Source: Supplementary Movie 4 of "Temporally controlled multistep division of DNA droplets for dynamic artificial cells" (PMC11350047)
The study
The authors make cell-free droplets from synthetic DNA as simple artificial cells. Two Y-shaped DNA nanostructures, Y_A and Y_B, do not bind each other directly but are held in one mixed droplet by two DNA linkers. Single-stranded trigger DNAs can cut the linkers. Triggers for the minor linker (10% of linker) are first blocked by inhibitor RNAs, which the enzyme RNase H degrades. The authors test how this chemistry affects droplet behaviour over time.

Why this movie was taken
It is one of a series varying RNase H or inhibitor RNA. Here RNase H is 0.025 U/µL and the total inhibitor RNA to trigger ratio is 1.0, the lowest RNA level in the series. Green: Y_A (6-FAM). Blue: Y_B (Alexa 405). Single-panel confocal view at 60 °C, about 1 min per frame, printed clock 4 min 30 s to 45 min 30 s; the clock presumably counts from trigger addition, but this is not stated. Scale bar 20 µm.

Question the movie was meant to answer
Do the arrangement of the two DNA components and the shape of the droplets change under this condition, and if so, when and how?

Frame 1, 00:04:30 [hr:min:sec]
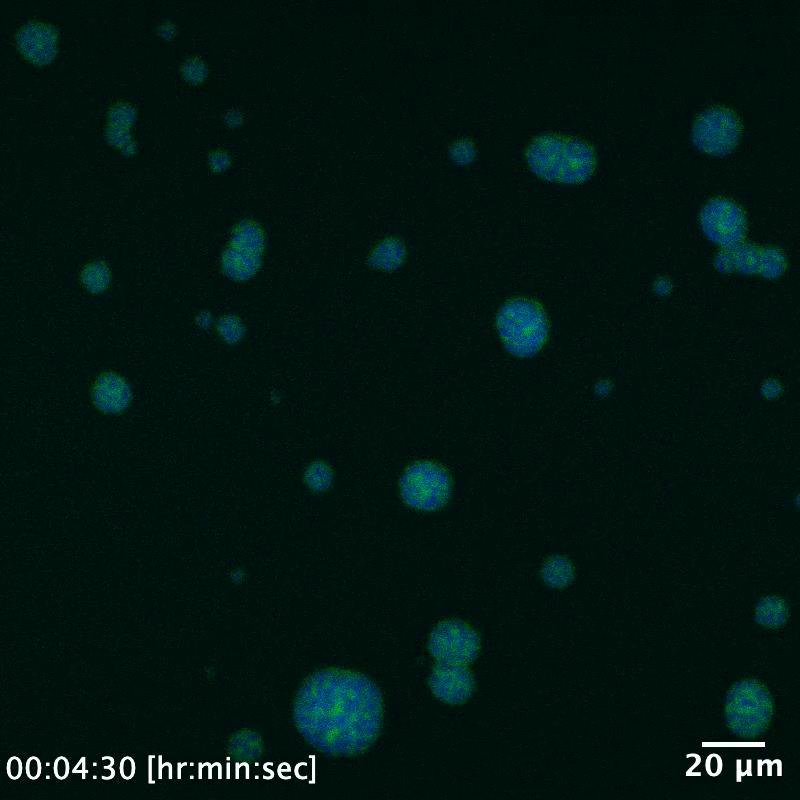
Each droplet is a liquid DNA network: Y-shaped nanostructures join others of their own kind through short, reversible base pairing, while two linkers bridge Y_A to Y_B and keep these otherwise non-binding species in one mixed phase. Triggers cut those bridges by strand displacement. Triggers for the major linker are free to act at once, whereas those for the minor 10% stay paired with inhibitor RNA until RNase H digests the RNA strand of the hybrid. The enzyme therefore works as a timer, and with RNA only matching trigger, the delay should be short. The experiment asks whether loss of the last bridges changes the internal arrangement of Y_A and Y_B, and the droplet's shape.

At 4 min 30 s, the droplets have already begun to demix internally while staying whole. The larger ones hold micrometre-scale, interwoven Y_A-rich and Y_B-rich patches, and many have a thin Y_A-rich edge, perhaps because Y_A favours the surface, though a focal offset between channels could add to it. Probably the major linker is largely cut and the remaining minor linker restrains coarsening. Most droplets are round, as surface tension would make them; the necked pairs and chains look like droplets in contact or partway through fusion, but one frame cannot exclude division.

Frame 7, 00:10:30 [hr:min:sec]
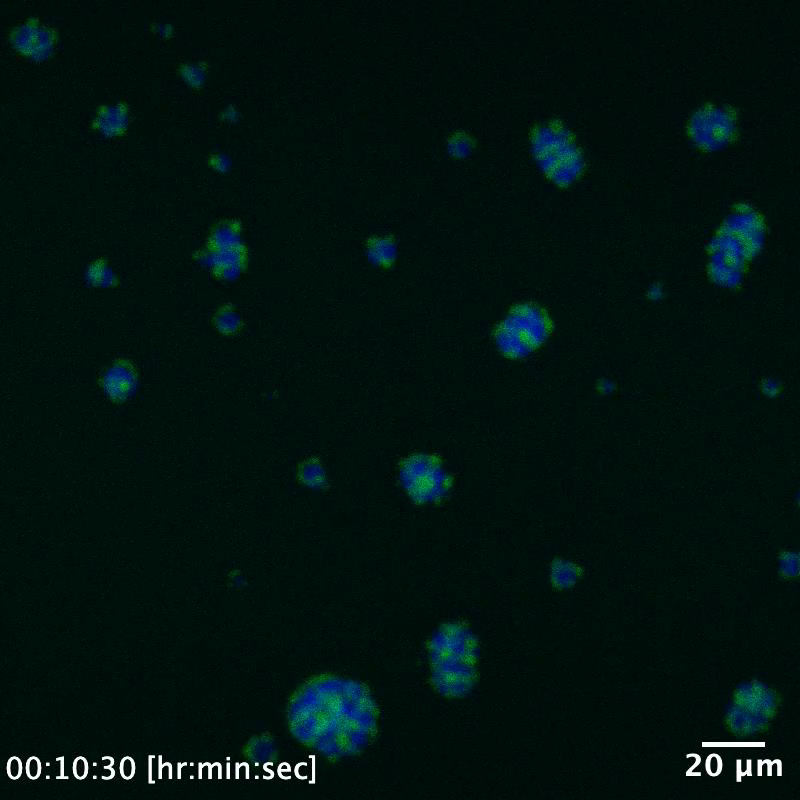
Y_A and Y_B are separating further, and the droplets are becoming lobed as they do. Over these six minutes the fine interwoven patches steadily coarsen into fewer, purer domains. From about 7 min 30 s, Y_A-rich domains bulge from the surface around Y_B-rich regions, and some of the smallest droplets are reduced to a few side-by-side lobes. Probably RNase H is freeing the blocked triggers and the minor linker is being cut, so like binds like and each phase rounds up under its own surface tension. The remaining bridges may still hold the lobes together, since no clear detachment is visible, but cutting itself is not imaged.

The droplets still flow and merge: the chain folds into one body that is notched at 8 min 30 s and simply elongated by 9–10 min, and the necked pair loses its waist. This settles the earlier doubt in favour of fusion, at least for these. A tiny droplet also drifts into a mid-sized neighbour by 9 min 30 s and sticks, but stays a distinct lobe, so a new contact still holds even as merging slows. The largest droplet stays nearly round, perhaps because its domains have farther to coarsen.

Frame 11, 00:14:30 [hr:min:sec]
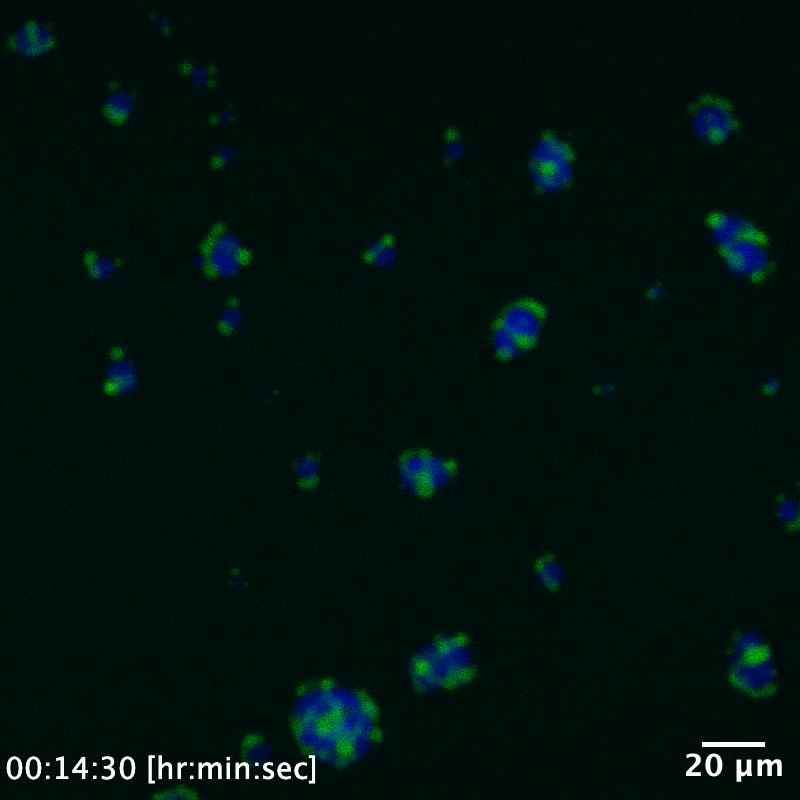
The droplets are sorting into Y_B-rich cores carrying separate Y_A-rich beads, and they are now close to coming apart. Between 10 min 30 s and 14 min 30 s most small droplets reduce to one Y_B body with one to three Y_A beads. A few beads hang by very narrow contacts, and any gap in this optical section could be bridged out of plane, so division is not yet established. Y_A gathers as beads rather than a continuous shell, probably because continued cutting of the minor linker makes Y_A–Y_B contact more costly, so each phase minimises the shared interface.

Size sets the pace: mid-sized droplets have merged their stripes into a few large domains, whereas the largest keeps many, though Y_A beads now bulge from its rim, so it is delayed rather than exempt. That fits coarsening over longer distances, though slower entry of trigger could contribute. One mid-sized droplet seems to resolve into distinct domains within a minute, which more likely reflects rotation than sudden demixing.

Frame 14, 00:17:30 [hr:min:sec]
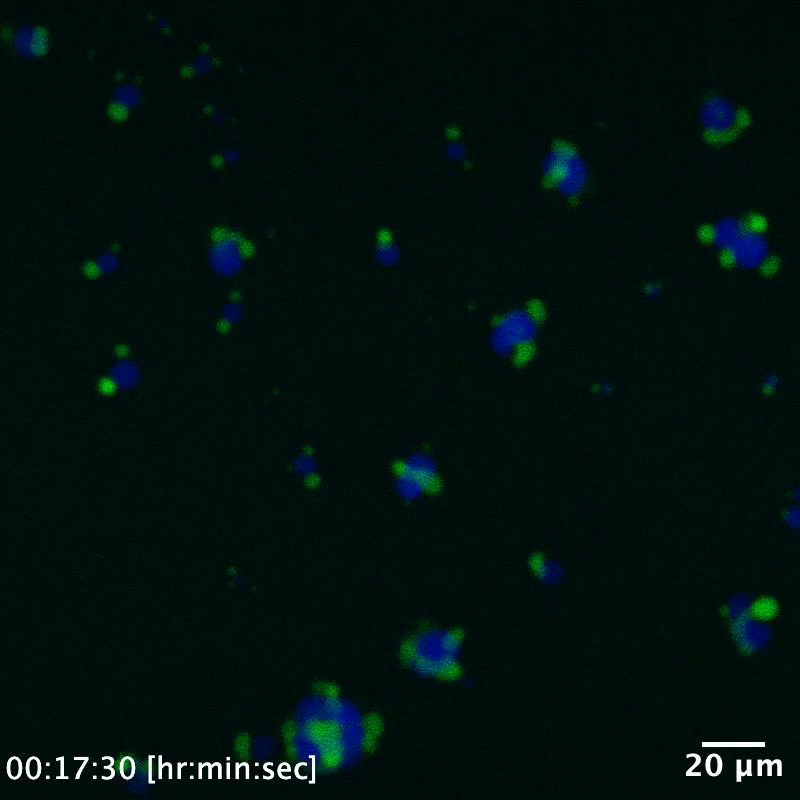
The Y_A phase is pulling off the Y_B cores by rounding up, and the smallest assemblies now appear to be dividing. In mid-sized droplets, Y_A films and crescents retract over these three minutes into a few compact beads: one elongated droplet becomes two joined Y_B lobes carrying four Y_A beads, and a small two-part droplet trades its Y_A crescent for a single bead. Probably the loss of minor-linker bridges makes shared interface too costly to keep, so contacts shrink to necks.

In several of the smallest assemblies, dark gaps now separate Y_A beads from the Y_B body. Most partners stay neighbours, so a thin or out-of-plane tether remains possible there. By 17 min 30 s, though, a few very small, dim Y_A beads float about 8 µm from any visible Y_B, so the tiniest satellites are probably already loose, although no single release can be followed.

The largest droplet is catching up, its many patches merging into a broad central Y_A domain and large lobes at its rim, which supports the coarsening-distance explanation. Where both signals still overlap in larger droplets, Y_A may lie above or below Y_B rather than mixed with it.

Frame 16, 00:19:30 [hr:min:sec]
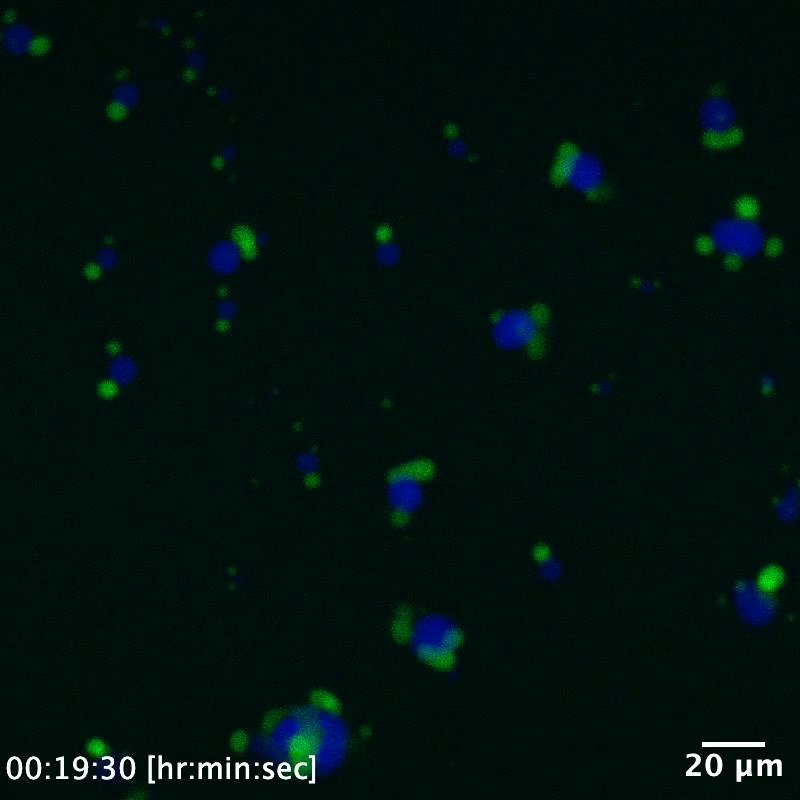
Each phase is now fusing with itself while the contacts between phases shrink, so mid-sized droplets are simplifying into one rounded Y_B core with a few Y_A bodies. The two joined Y_B lobes have merged into a single oval core, and its four Y_A beads now sit on narrow contacts or across slight gaps. A neighbouring droplet's Y_A lobes have gathered into one elongated body beside a round core. Both phases therefore still flow, and like-with-like cohesion probably persists while the minor-linker bridges are lost.

In the central droplet, the Y_A band that overlapped the Y_B lobes becomes a bar along one side of a single core. Rotation probably contributes, which supports the idea that such overlap is stacking rather than mixing.

The largest droplet is starting to shed: its lateral Y_A lobe gives way to a small, dim bead across a clear gap, though part may have left the focal plane. Tiny Y_A satellites are coming loose as well. One stands about 4 µm clear of its Y_B core at 18 min 30 s before drifting back nearer, and by 19 min 30 s a lone Y_A bead lies some 18 µm from the nearest Y_B. Larger partners mostly remain close together, so release need not mean rapid dispersal.

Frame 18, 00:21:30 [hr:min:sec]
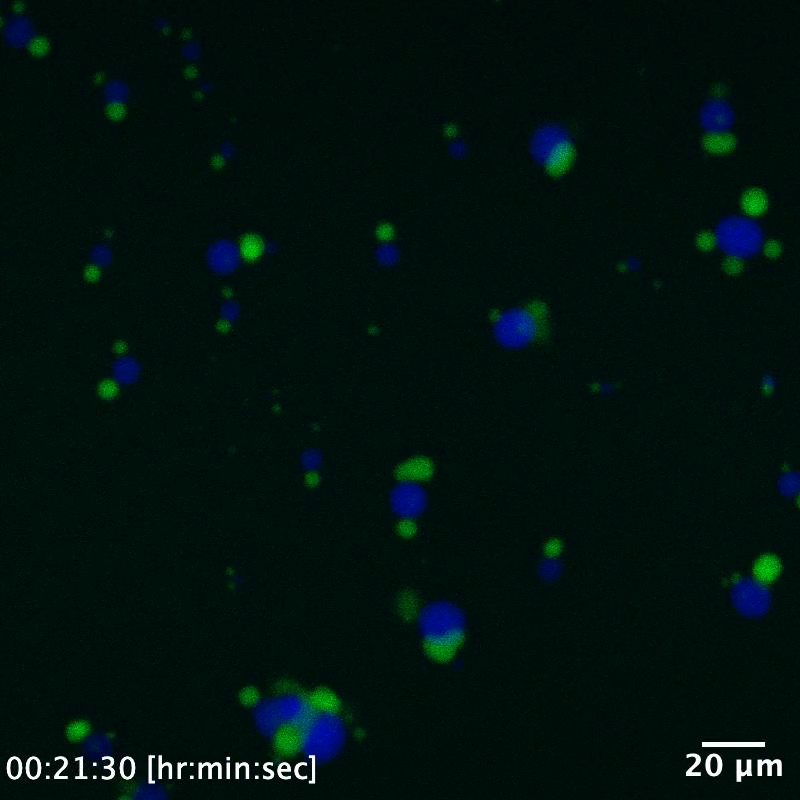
Y_A bodies are finishing fusion with one another and rounding up, while their contacts with Y_B keep shrinking, so mid-sized assemblies are becoming sets of nearly separate single-phase droplets. In one, a bent, two-lobed Y_A body becomes a single round bead between a Y_B core and a tiny Y_B bead. In the four-bead assembly, the oval Y_B core rounds further and its largest Y_A bead moves outward across a clearer gap. Probably few minor-linker bridges remain to resist this.

The first division that can be followed from start to finish happens now. A tiny trio, one Y_B bead between two Y_A beads, is intact at 20 min 30 s. A minute later the Y_B bead has moved about 10 µm off with one Y_A bead, leaving the other exactly where it was, so one contact failed before the other.

One upper assembly shows Y_A beside Y_B, then overlapping it, then on the opposite side, all within two minutes. Tumbling explains this far better than remixing and strengthens the stacking interpretation.

The largest droplet is opening into a cluster: its broad Y_B region now forms two main lobes with Y_A wedged between and around them. Rotation may expose part of this arrangement. Most other small partners still stay close.

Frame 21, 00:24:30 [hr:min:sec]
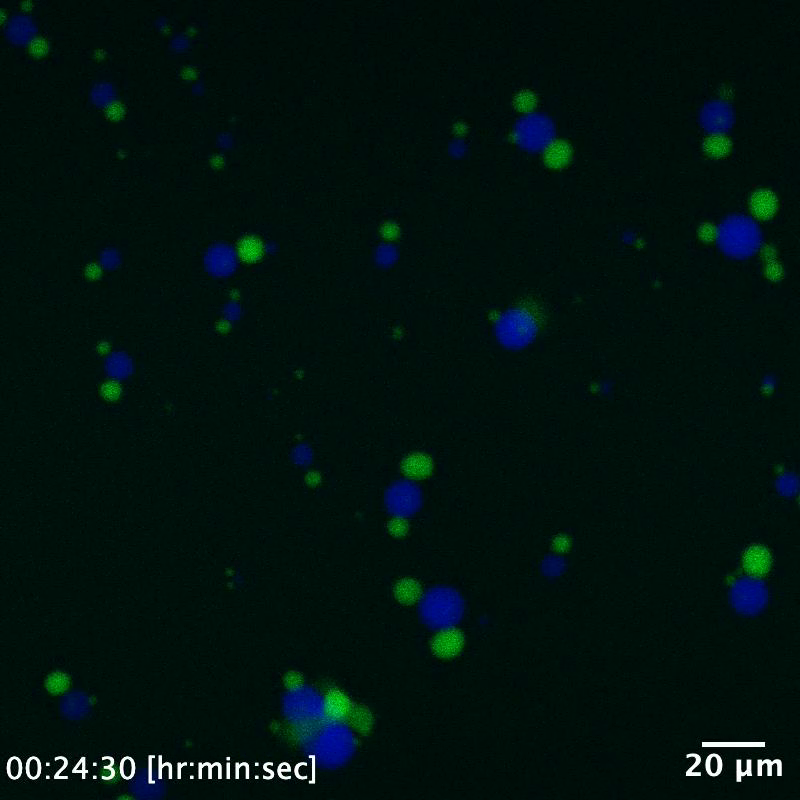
Division is spreading from tiny satellites to larger beads of the small assemblies: one Y_A bead, upper left, has moved several micrometres from its Y_B core, a gap too wide for a short tether to be likely. Elsewhere small partners sit across wider gaps yet drift as groups, so much of the lingering proximity probably reflects slow diffusion or shared flow.

Mid-sized assemblies are approaching the same state. In the lower central one, the Y_A cap overlapping its core withdraws into a round bead at a narrow contact, while elongated Y_A bodies elsewhere round up. The assembly that tumbled earlier now shows Y_A beads on opposite sides of a Y_B core, so some Y_A had probably been hidden out of plane.

In the four-bead assembly, one Y_A bead travels around the now-round core to touch another. Y_A self-binding probably holds them, although they have not fused yet.

The largest cluster remains joined; its two Y_B lobes are rounder, with Y_A still between and around them.

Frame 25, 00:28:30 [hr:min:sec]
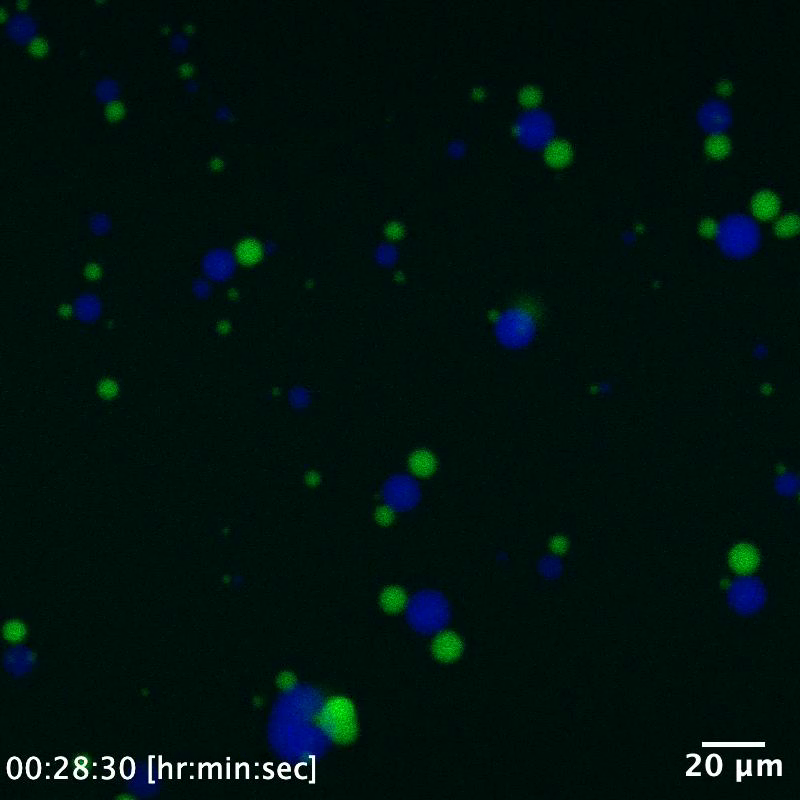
Division is now clear among the small assemblies. Y_B cores travel away from Y_A beads that barely move, until some former partners lie about 15–25 µm apart, too far for a short tether. This suggests drift carries the freed cores while many Y_A beads rest on or stick to the chamber surface. In one trio, though, the core leaves its larger bead behind and carries the smaller one along, so bridges are probably being lost unevenly between contacts.

Self-binding still works. In the four-bead assembly, the two touching Y_A beads move off the Y_B core and merge into one oval body. In the largest cluster, the two Y_B lobes fuse into a single broad body, and the wedged Y_A gathers into a compact lobe on its side. So it first simplifies by fusing within each phase rather than by splitting.

Most mid-sized assemblies remain side by side, either through residual bridges or because larger bodies drift more slowly.

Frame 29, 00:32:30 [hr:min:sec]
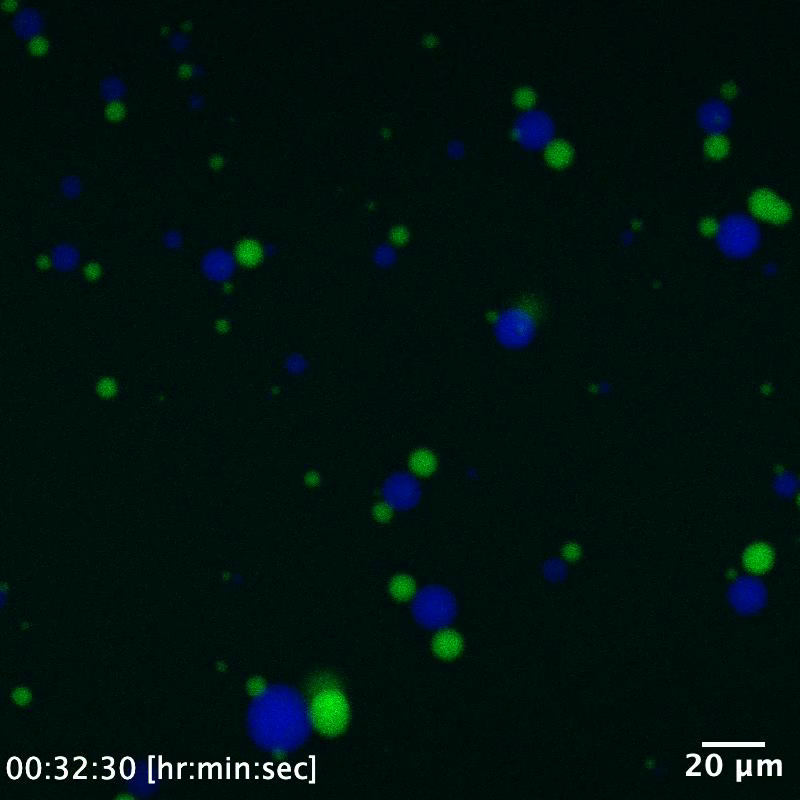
Release continues among the small assemblies while each phase still fuses with itself. In the upper-right assembly, the oval Y_A body moves into the larger Y_A bead, touches it by about 29 min 30 s, and the necked pair relaxes into one smooth, elongated drop by 32 min 30 s. Minutes-long relaxation suggests a viscous liquid whose Y_A–Y_A pairing survives bridge cutting.

Y_A and Y_B behave oppositely. The drifting trio core, now over 40 µm from the larger Y_A bead it had left, comes up against a different Y_A bead, the one shed by the neighbouring assembly. It stays within about 1 µm of it from 29 min 30 s to 31 min 30 s, then moves on without merging, its own smaller bead still alongside. That fits the loss of most bridges, since the new contact neither fuses nor holds, though a vertical offset is possible.

In the largest cluster, the Y_B body becomes nearly spherical and its Y_A lobe retreats to a narrow contact or slight gap; hazy Y_A nearby lies out of focus.

Some isolated Y_A beads also travel many micrometres, so surface sticking is not general to Y_A. Most mid-sized groups stay together; the Y_A caps of some shift around their cores, suggesting loose contacts.

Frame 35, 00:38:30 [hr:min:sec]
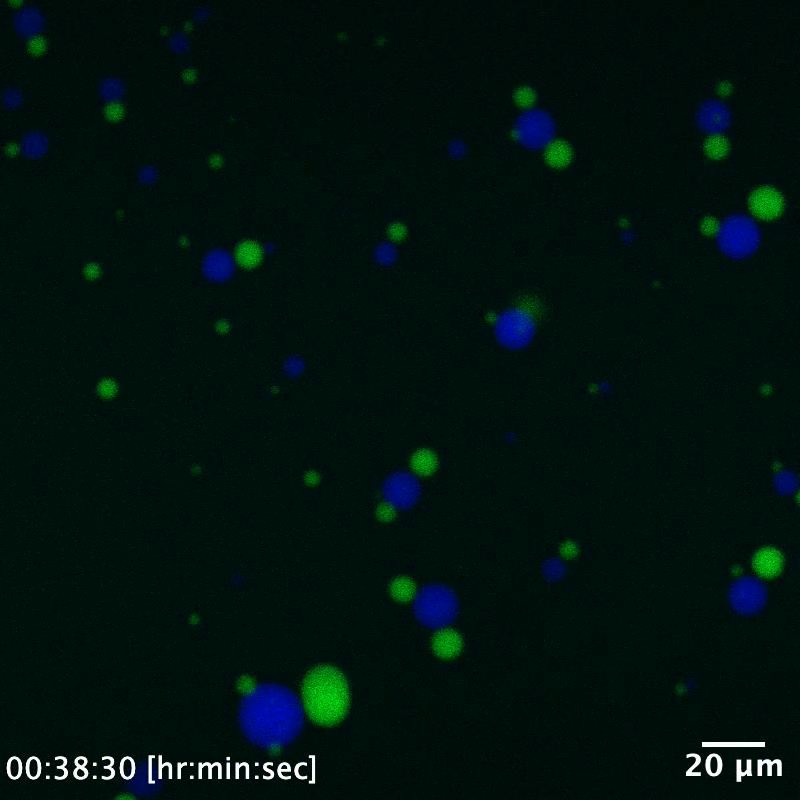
Like-with-like fusion is nearing completion while the last small partners let go. Beside the largest Y_B core, the hazy Y_A comes into focus as a second lobe, joins the in-focus one by about 35 min 30 s, and the pair relaxes into one broad oval by 38 min 30 s. This supports reading the haze as out-of-plane Y_A. The upper-right Y_A drop also becomes nearly round. Y_A thus remains liquid, probably because its own base pairing is not a trigger target.

Near the largest cluster, a tiny Y_A–Y_B pair divides: from 34 min 30 s the Y_A bead leaves, ending over 30 µm from a Y_B bead that barely moves, so either phase can be the mobile partner.

The trio core, by contrast, drifts nearly 40 µm with its small Y_A bead still alongside, suggesting residual bridges there, although shared flow could contribute. Most mid-sized groups stay together, with some Y_A beads swinging around their cores, so cutting may be incomplete or their diffusion slow.

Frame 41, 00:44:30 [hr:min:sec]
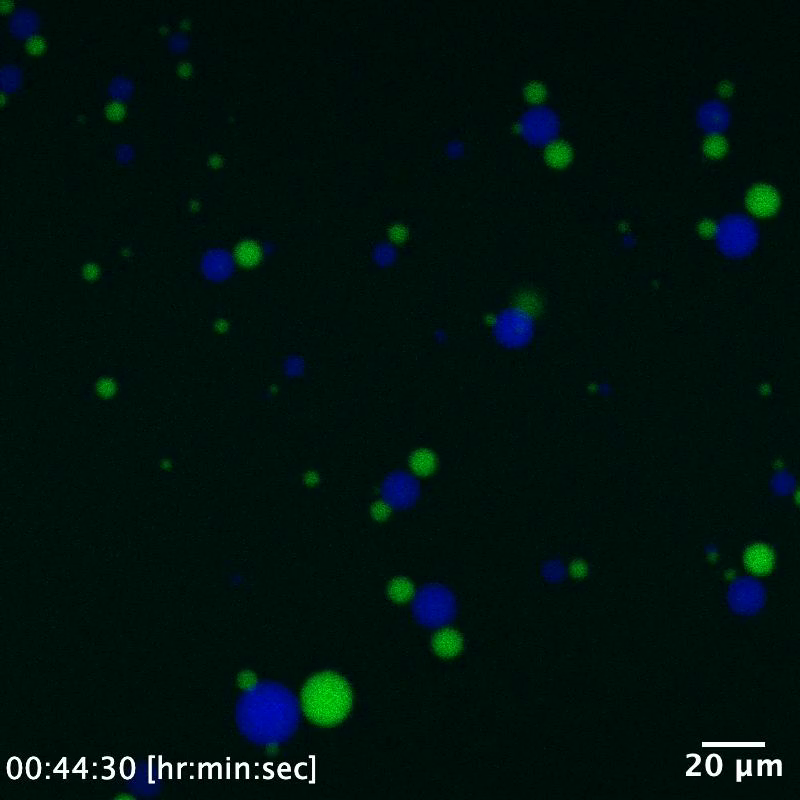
The droplets have nearly reached their end state: single-phase Y_A and Y_B droplets, some free and others still lightly attached to a partner. The large Y_A oval beside the biggest Y_B core relaxes to a near-sphere, about nine minutes after its two lobes joined. Y_A is thus still a viscous liquid whose own pairing survives, and no new fusions are evident.

A tiny Y_A–Y_B pair at lower right drifts over 40 µm toward a mid-sized assembly, tumbling on the way yet never separating. Shared flow alone should let such small beads wander apart, so a few bridges or another weak adhesion probably hold them. Another small pair stays close as its Y_A bead swings around the Y_B core, suggesting a loose contact. A lone Y_B bead meanwhile drifts about 40 µm.

Most mid-sized groups barely change. Division is therefore common among the smallest droplets but incomplete overall, and these frames cannot separate residual linker from surface sticking or slow diffusion in larger groups.

